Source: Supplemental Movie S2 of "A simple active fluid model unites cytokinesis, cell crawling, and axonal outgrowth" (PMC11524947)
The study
The authors compare published recordings of movement inside dividing cells, crawling cells and neurons, and fit the measured flows with a physical model of force, viscosity and adhesion.

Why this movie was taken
It sets two kinds of crawling next to each other. Left, "Amoeboid Migration": a Walker carcinoma cell confined in a BSA-coated channel, shown as a grey transmitted-light-type view (top) and as fluorescence of non-muscle myosin II regulatory light chain-GFP (below). The printed clock runs from 0 to 170 s and belongs to this clip; the view is fixed to the channel. Right, "Mesenchymal Migration": a fish keratocyte with actin filaments labelled by rhodamine-phalloidin; the original recording lasts only 30 s and no clock is printed. Under each cell is a kymograph (position across, time downward; bar 10 µm, arrow 1 min). The right one is a short kymograph repeated six times.

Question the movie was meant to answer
How do the labelled material and the cell outline move in different regions of each cell, and how do the two cells compare?

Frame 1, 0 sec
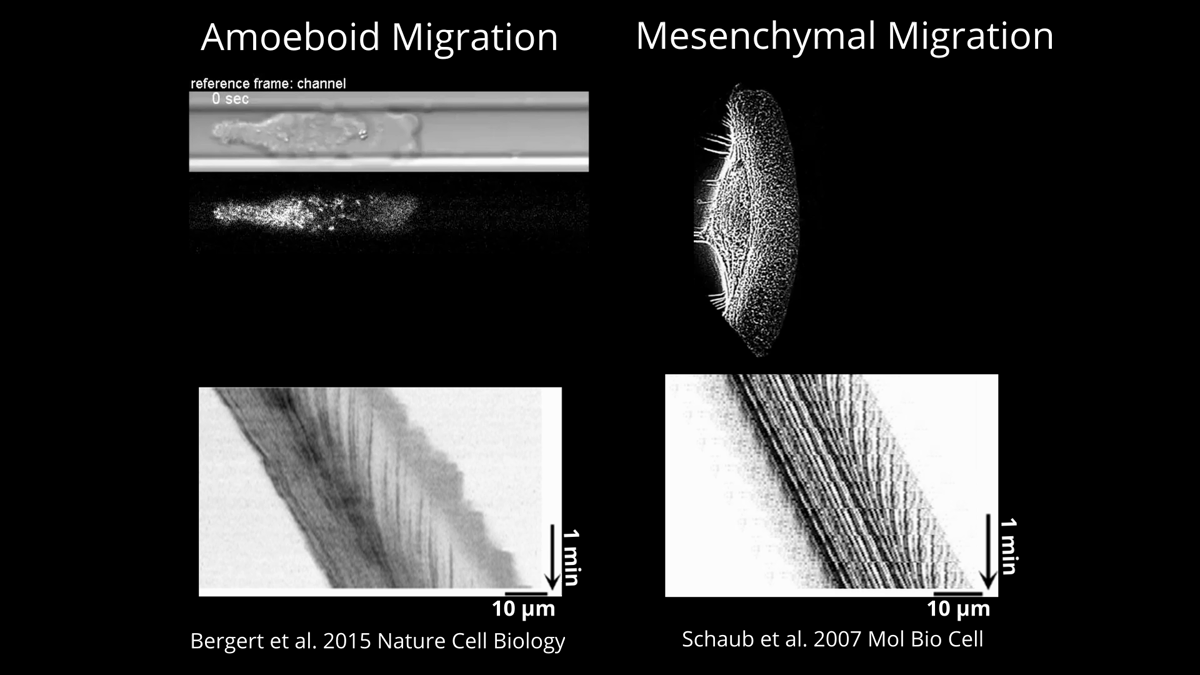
Two cells crawl by coupling actomyosin to their surroundings in different ways. In the Walker carcinoma cell, myosin II contracts the cortex beneath the membrane. In work on this cell type in channels, blocking ROCK removes the rear myosin, the rearward cortical flow, the blebs and the migration; nonspecific wall friction, higher on BSA than on PEG coating, replaces focal adhesions (PMC12019219). In keratocytes, actin polymerises against the leading membrane, adhesions hold the network nearly still on the substrate, and myosin contracts it at the rear. The experiment asks where each cell's network stays put, slips backward or is carried along.

The carcinoma cell is already polarised: myosin is concentrated in a narrow tail and the rear half, sparser and punctate mid-cell, and a diffuse haze in the notched, clear front, probably blebs that have yet to build much cortex. The keratocyte is polarised too, with a broad, finely textured actin lamellipodium ahead of the cell body, denser bundles along its rear margin, and trailing fibres, probably retraction fibres; the recorded field cuts off the central ones, so where they end is unknown.

One frame shows no motion, but the kymographs preview it: in both, rear features travel with the cell, while features nearer the front run closer to vertical, so they move much less over the channel or substrate. The carcinoma front advances in steps, consistent with repeated blebbing.

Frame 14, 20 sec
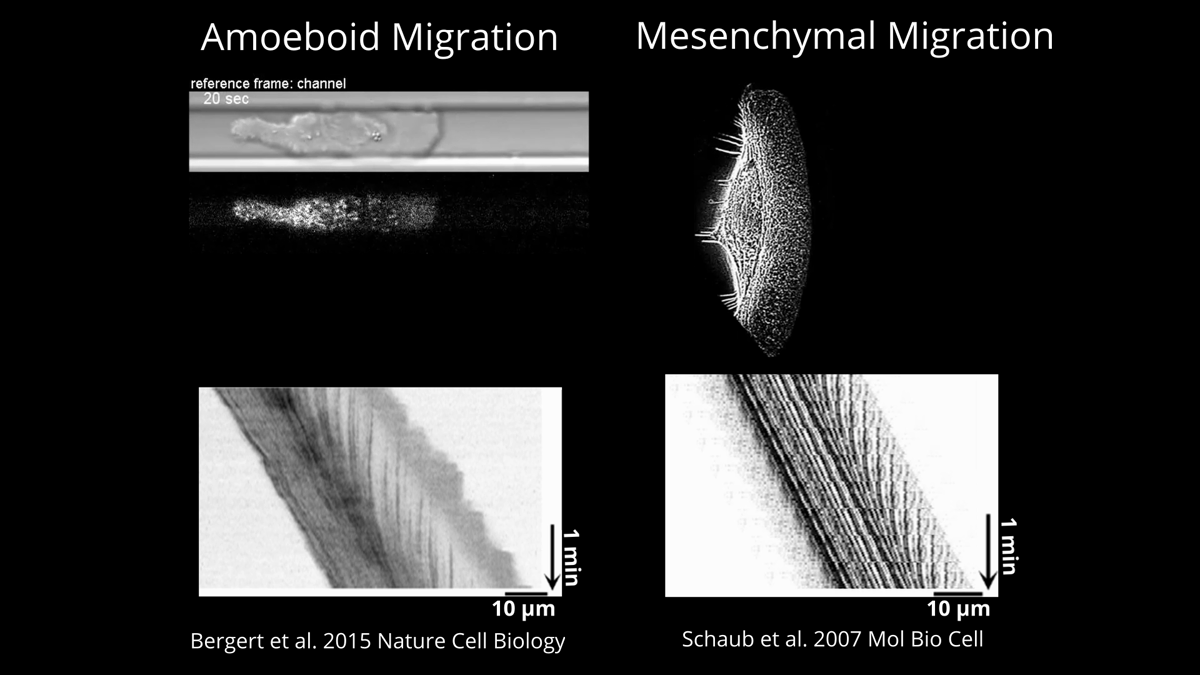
Both cells advance while keeping their polarity. The carcinoma cell's tail follows steadily and moves almost as far as its front, about a tenth of the cell's length, so front expansion is matched by rear retraction. Its front advances in small uneven steps: separate lobes push out and merge, until the notched edge fills into a blunt, smooth cap. This fits pressure-driven blebs coalescing, though neither pressure nor membrane detachment is seen directly. Myosin stays densest in the rear, and discrete foci now lie where the front haze was, probably because cortex is assembling at the base of the bleb. The tail keeps its narrow width.

The keratocyte glides smoothly with its crescent shape intact. An unchanged lamellipodium width implies that actin assembly at the front balances network loss behind. At its rear, one thin fibre first touches a small ring-shaped spot, then parts from it within a few seconds; the spot stays on the substrate as the fibre moves off with the cell, as expected if a rear attachment has let go. The central fibres cannot be judged, because the edge of the recorded field cuts off their outer ends. At 20 sec the whole cell jumps forward, spot included, probably because the short recording restarts.

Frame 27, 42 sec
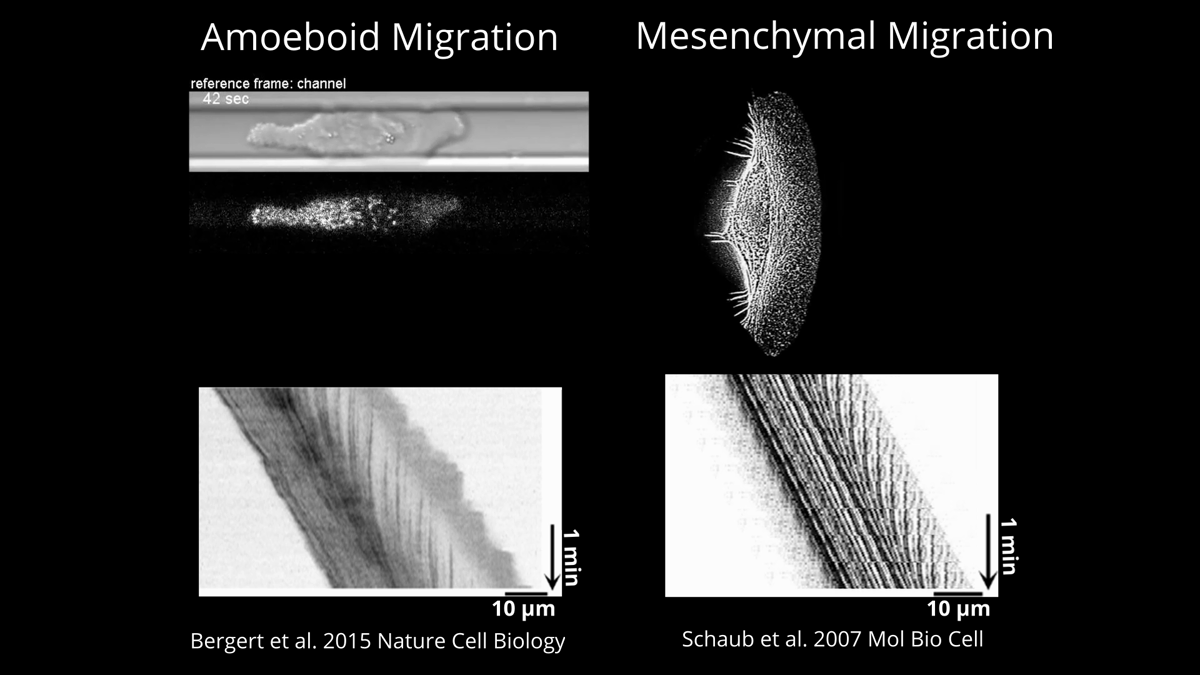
The carcinoma cell's protrusion becomes asymmetric: one side of its smooth cap keeps advancing along a channel wall while the other side stalls almost where it was at 20 sec, drawing the front into a tapered lobe. The front reaches farther than the tail follows, so protrusion and retraction need not balance at every moment. A new pressure-driven bleb or a local cortical weakness could focus the outflow there, but neither is visible directly. The myosin haze takes the lobe's shape and begins where the granule-filled cytoplasm ends, probably because it is mostly soluble or weakly bound myosin filling the clear protrusion. A sparse zone separates it from the mid-cell foci, which stay almost fixed to the channel while the dense rear advances. This fits cortex left nearly in place until the contracted rear catches up.

The keratocyte repeats the glide seen in the first 20 sec, shifted forward, so its constant outline is not new evidence. Its central rear fibre tips, now inside the recorded field, advance nearly as far as its leading edge, while the small spot behind the cell stays put. At least these fibres are being dragged or released, probably as rear adhesions slip.

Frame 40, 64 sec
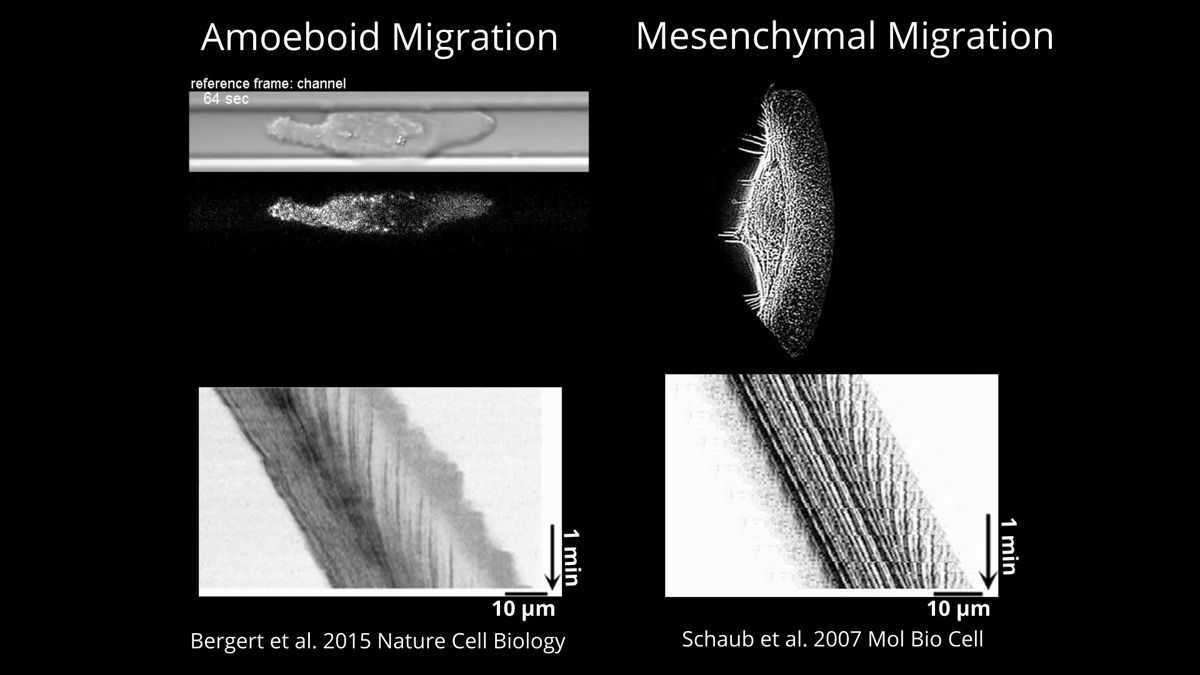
The carcinoma cell extends its lobe in further steps rather than by steady inflation. The lobe stays smooth and hugs the channel wall, but its tip jumps near 48 and 56 sec and pauses between, gaining about one and a half times the distance its tail does, so the cell lengthens. Because the tail advances steadily, rear contraction probably keeps pushing cytoplasm forward, with the tip yielding intermittently. By the end the stalled flank has also begun to fill, so the lobe thickens toward the opposite wall. Myosin forms an even haze throughout the lobe, still separated from the mid-cell foci by a sparse zone, so motors have not visibly loaded onto cortex there. The mid-cell rim brightens relative to the interior over the last few seconds; cortical recruitment or a focus shift could cause this.

The keratocyte's front and central rear fibre tips advance together, supporting balanced assembly and rear release. The spot behind it jumps forward with the cell at about 44 sec, stays still as the cell moves on, then jumps again at the end. These are restarts of the short recording, so the cell's constant shape is evidence for about 30 s only, not for lasting stability.

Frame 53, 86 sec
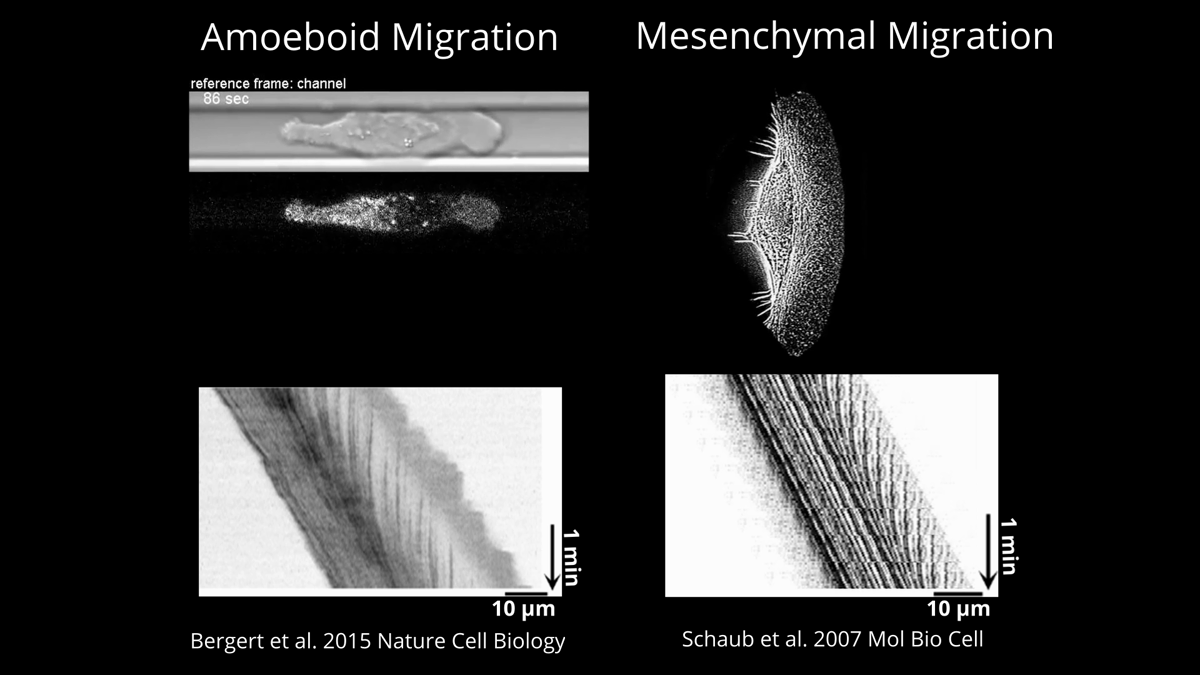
The carcinoma cell redirects its outflow sideways. The tapered lobe barely advances until about 70 sec; at 74 sec a small knob appears at the flank side of its tip, and by 76-78 sec this swells across the channel toward the opposite wall and rounds into a broad cap. Such an abrupt turn fits a secondary bleb opening at a weak patch of cortex, though pressure-driven reshaping of the same lobe could look similar. Meanwhile the tail advances steadily, about twice as far as the front tip, so the cell shortens: rear contraction continues while the expelled cytoplasm widens the front instead of lengthening it. Myosin fills the new cap as a diffuse haze almost as soon as it forms. The sparse zone still separates this haze from the mid-cell foci, which remain fixed to the channel as the rear approaches, consistent with near-stationary cortex.

The keratocyte's edge and rear fibre tips again advance together past a spot that stays put. This is another replay, so it adds no independent evidence.

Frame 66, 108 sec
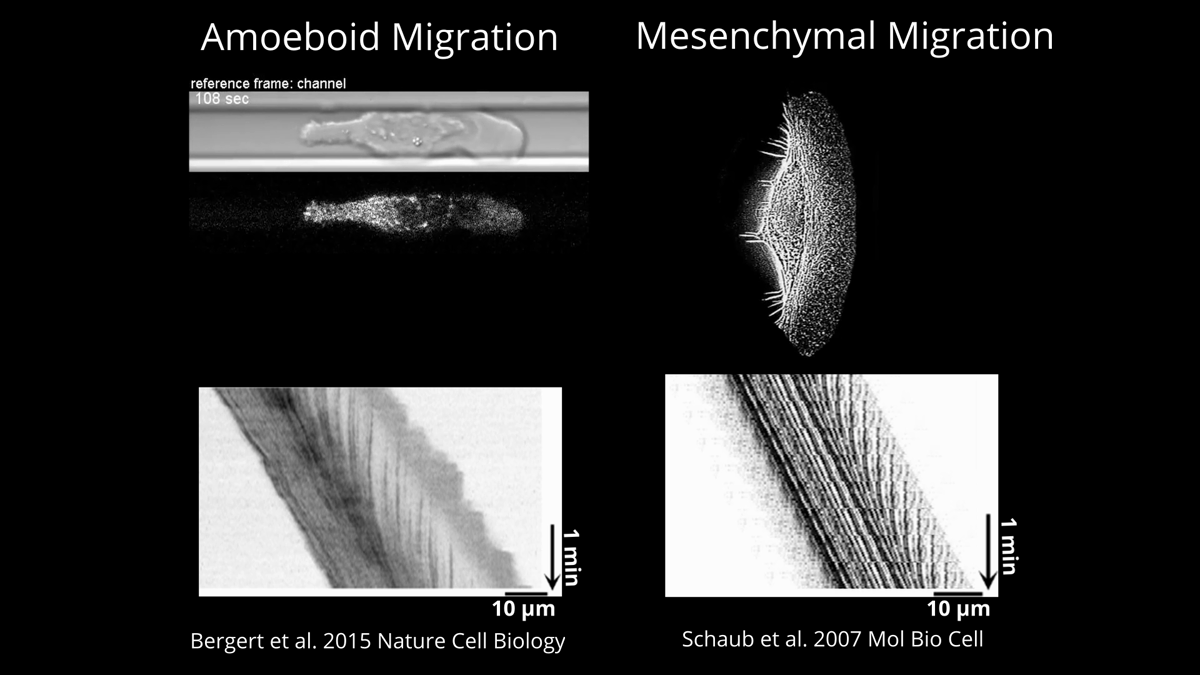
The carcinoma cell turns its sideways bulge into forward progress by opening a fresh bleb. Its cap barely moves until about 92 sec; at 94 sec a clear bulge pushes out near the wall the cap had swollen toward, and it widens across the front by about 100 sec before slowing. A faint line where the old edge lay stays visible inside the bulge for several seconds, and the myosin haze lags behind the new edge, catching up only by about 106 sec. Both fit membrane lifting off old cortex, which in other blebbing cells is left behind while new cortex forms beneath the membrane (PMC12699424). The tail advances steadily and about as far as the front, so length hardly changes: steady rear contraction feeds a stop-and-go front.

Myosin remains densest in the rear, and the sparse zone persists behind the haze. Toward the end mid-cell myosin forms a sharper outline around a dark interior; a focus change could explain this.

The keratocyte advances evenly, rear fibre tips matching its leading edge, while a spot among the rear fibres holds still before becoming indistinct. This is replayed material, and so shows steady gliding only within the original 30 s.

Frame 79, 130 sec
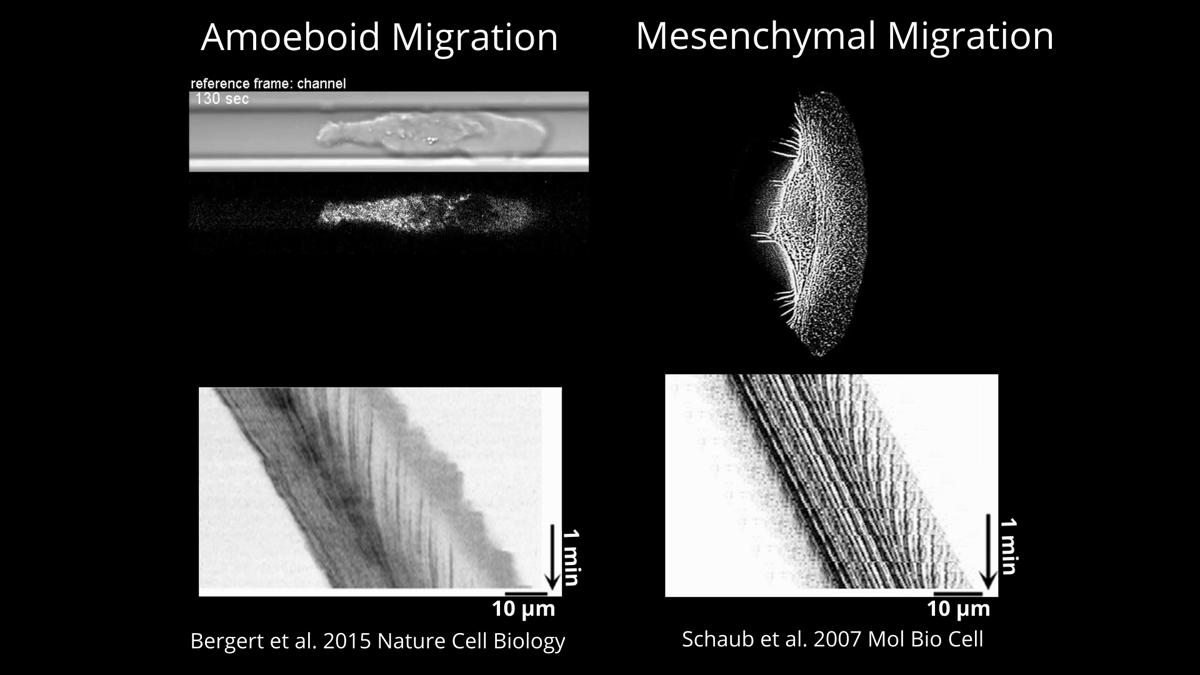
The carcinoma cell releases its rear-driven outflow in more stop-and-go steps. The front makes a small step at about 114 sec, pauses until 120 sec, then bulges at 122 sec and spreads until about 128 sec. The tail moves up steadily but covers only about two-thirds of the front's distance, so the cell lengthens. This supports a contracting rear feeding intermittent blebbing, with the pauses probably lasting until membrane or weak cortex yields again.

Myosin's front haze lags several seconds behind the larger step, leaving the newest part of the protrusion dim at 130 sec. That fits a fresh, cortex-poor bleb, though its thinness or focal position could also weaken the signal. Grainy myosin fills part of the dark mid-cell interior nearest the rear, plausibly as the contracted rear catches up with slower cortex. The myosin-poor zone farther forward remains and darkens; it overlies the front of the granule-filled cytoplasm, so organelles or the nucleus may be excluding myosin there.

The keratocyte's spot jumps forward just after 108 sec, then stays still while front and rear fibre tips advance equally. Within this replay, the cell leaves the spot behind while rear fibres are drawn along, consistent with slipping rear adhesions.

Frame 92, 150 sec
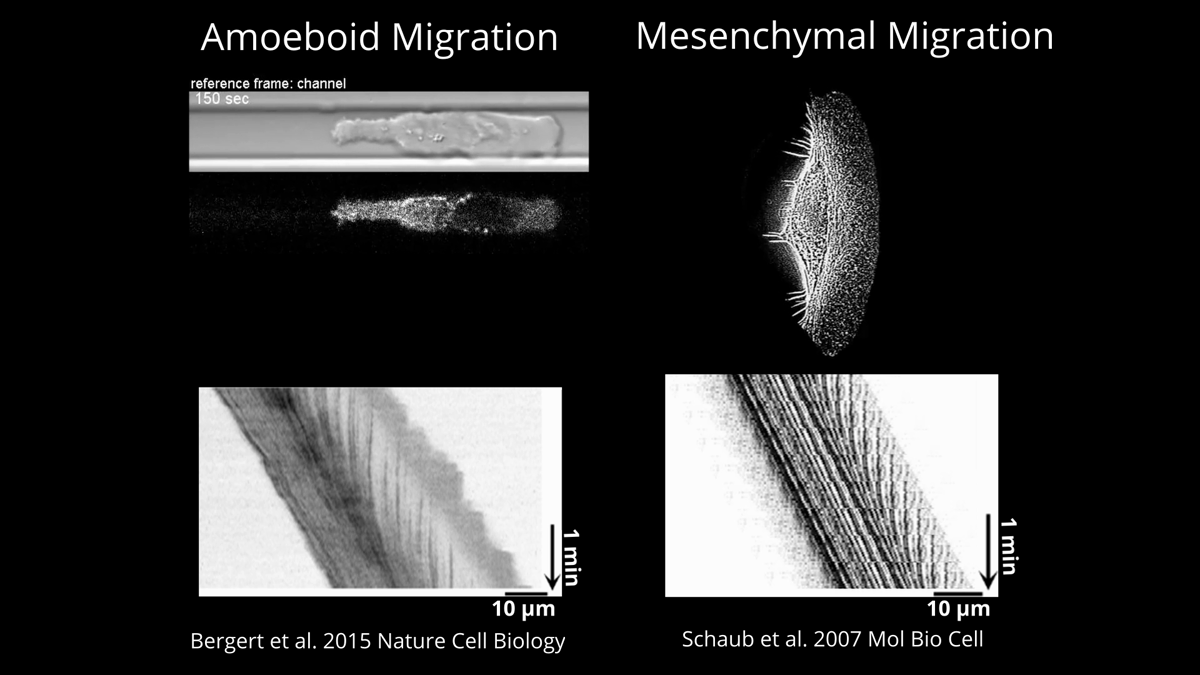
The carcinoma cell spends this interval mainly catching up and filling out, rather than reaching forward. Its front barely moves until about 136 sec, creeps ahead until about 144 sec, then nearly stops as the lobe broadens into a square-ended cap. The tail gains slightly more ground, so the cell shortens a little: rear contraction probably now widens the front. Myosin's diffuse haze reaches the front edge by about 140 sec, faster than the edge itself advances. This fits a thin new bleb thickening and filling with myosin-containing cytoplasm, though a focus change could contribute.

The myosin-poor zone behind the cap, already clear at 130 sec, now becomes a broad, dark gap. The haze still begins where the granule-filled cytoplasm gives way to the clear cap, so the gap travels forward with that cytoplasm. Foci along its edges stay nearly fixed to the channel while the tail approaches, matching the kymograph's near-vertical streaks and supporting almost stationary cortex there.

The keratocyte's leading edge and rear fibre tips again advance equally, adding little beyond the original 30 s.

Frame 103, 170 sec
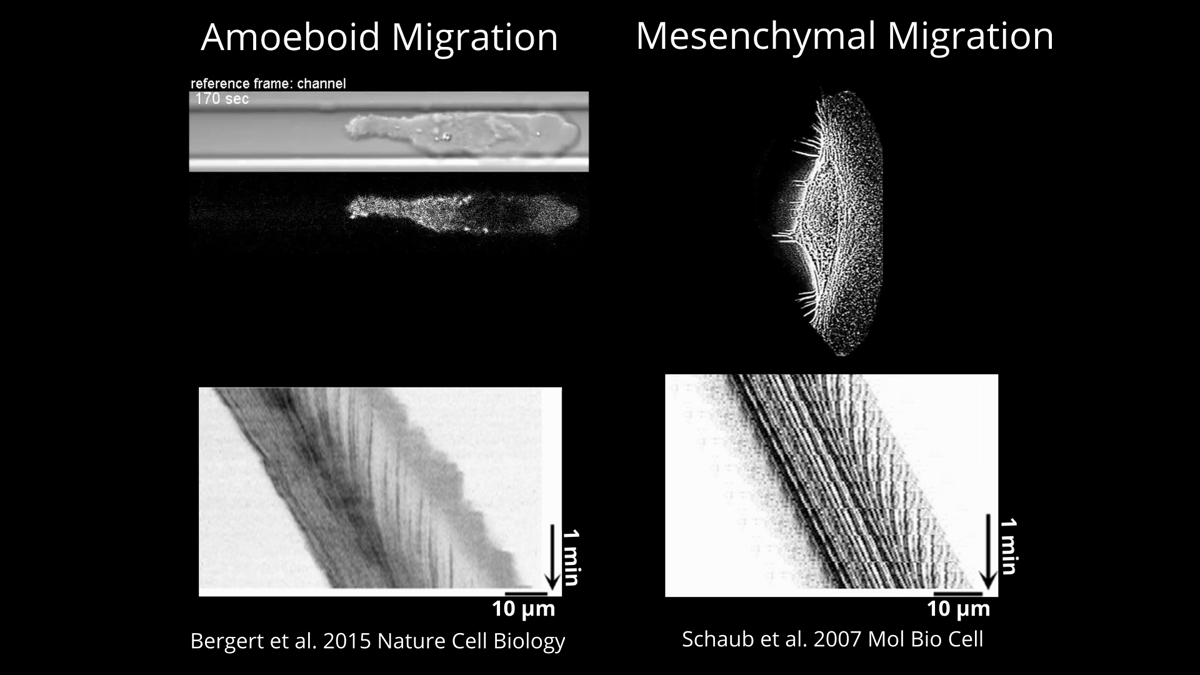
The carcinoma cell ends with two more local releases at the front. At 152-154 sec the cap bulges from one corner and fills out square again by about 158 sec; it then stalls until 166 sec, when a narrower rounded nose begins to push from its middle, clear by 168-170 sec. Because the tail advances steadily throughout, covering about three-quarters of the front's total distance, the trigger is probably local yielding of membrane or weak cortex rather than a surge in rear contraction, though pressure is not measured. Myosin's haze is still faint in the nose at 168 sec but fills it by 170 sec, faster than it filled the front after the 122 sec step, which fits myosin-containing cytoplasm flowing in behind the membrane. Foci bordering the myosin-poor zone stay almost fixed to the channel as the tail closes in, again supporting nearly stationary mid-cell cortex.

The keratocyte's rear fibre tips glide evenly past a stationary spot, consistent with continued rear-adhesion slippage. Its flattened leading edge is cut off by the recorded field, so neither front shape nor equal front and rear advance can be judged here.

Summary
The Walker carcinoma cell crawls by pairing steady, myosin-rich rear retraction with uneven frontal protrusion. In work on these cells, myosin contraction drives rear accumulation, cortical flow and blebbing, and nonspecific wall friction replaces focal adhesions (PMC12019219); neither pressure nor friction is measured here. From 0 to 170 sec the tail advances about 85% as far as the front, so the cell lengthens by roughly a tenth. The front tapers along one wall by 42 sec, lengthens in steps to 64 sec, bulges across the channel at 74–78 sec, opens fresh bulges at 94, 122 and 152 sec, and extends a rounded nose by 170 sec. These probably are blebs opening where cortex or its membrane attachment is weak: at 94 sec the old edge stays visible inside the bulge, and myosin haze lags behind the edge at 94 and 122 sec. Myosin stays dense behind and hazy in front, with a sparse zone between that darkens with time.

The keratocyte keeps a crescent shape as its leading edge and rear fibres advance together. Actin assembly in front probably balances network contraction and loss behind, but the recording restarts about every 22 sec of the movie clock, so the evidence covers about 30 s.

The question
Largely answered, within limits. In the carcinoma cell, rear myosin travels forward with the tail, mid-cell foci stay nearly fixed to the channel for tens of seconds, and the front haze follows a stepped edge. Mid-cell cortex therefore moves backward relative to the advancing cell. In the keratocyte, frontal lamellipodial actin stays still on the substrate while the edge moves past it; actin at the rear and around the cell body is carried along at nearly cell speed, drifting slightly toward the midline on both sides, as rear contraction would do. Both networks are thus slow ahead and swept forward behind, but the fronts differ: stepped versus smooth. By its kymograph the carcinoma cell advances about 10 µm/min; the keratocyte advances about 8 µm/min by its printed arrow, but nearer 5.5 if each repeat really lasts 30 s. Different labels, focus changes, replay and the cropped keratocyte edge at the end prevent a full comparison.

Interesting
First, the carcinoma cell's rear advances steadily while its front pauses and jumps. Frontal yielding, rather than bursts of contraction, may set the steps. I am moderately confident; imaging membrane and cortex labels together while tracking rear strain and pressure would test it.

Second, the myosin-poor zone lies over the front of the granule-filled cytoplasm, and the haze begins where the clear cap begins. A nucleus or organelles excluding myosin therefore seems likelier than young cortex awaiting motors, though my confidence is modest. Confocal imaging of actin, myosin and the nucleus, with photobleaching of the haze, would distinguish them.

Third, the keratocyte's rear fibres are carried forward while a nearby spot stays behind, and one fibre parts from that spot early in each replay. Rear adhesions may slip or release while leaving material attached; the movement is clear within the loop, its cause uncertain. Live imaging of adhesion proteins with traction-force measurements, before and after myosin inhibition, would test this.

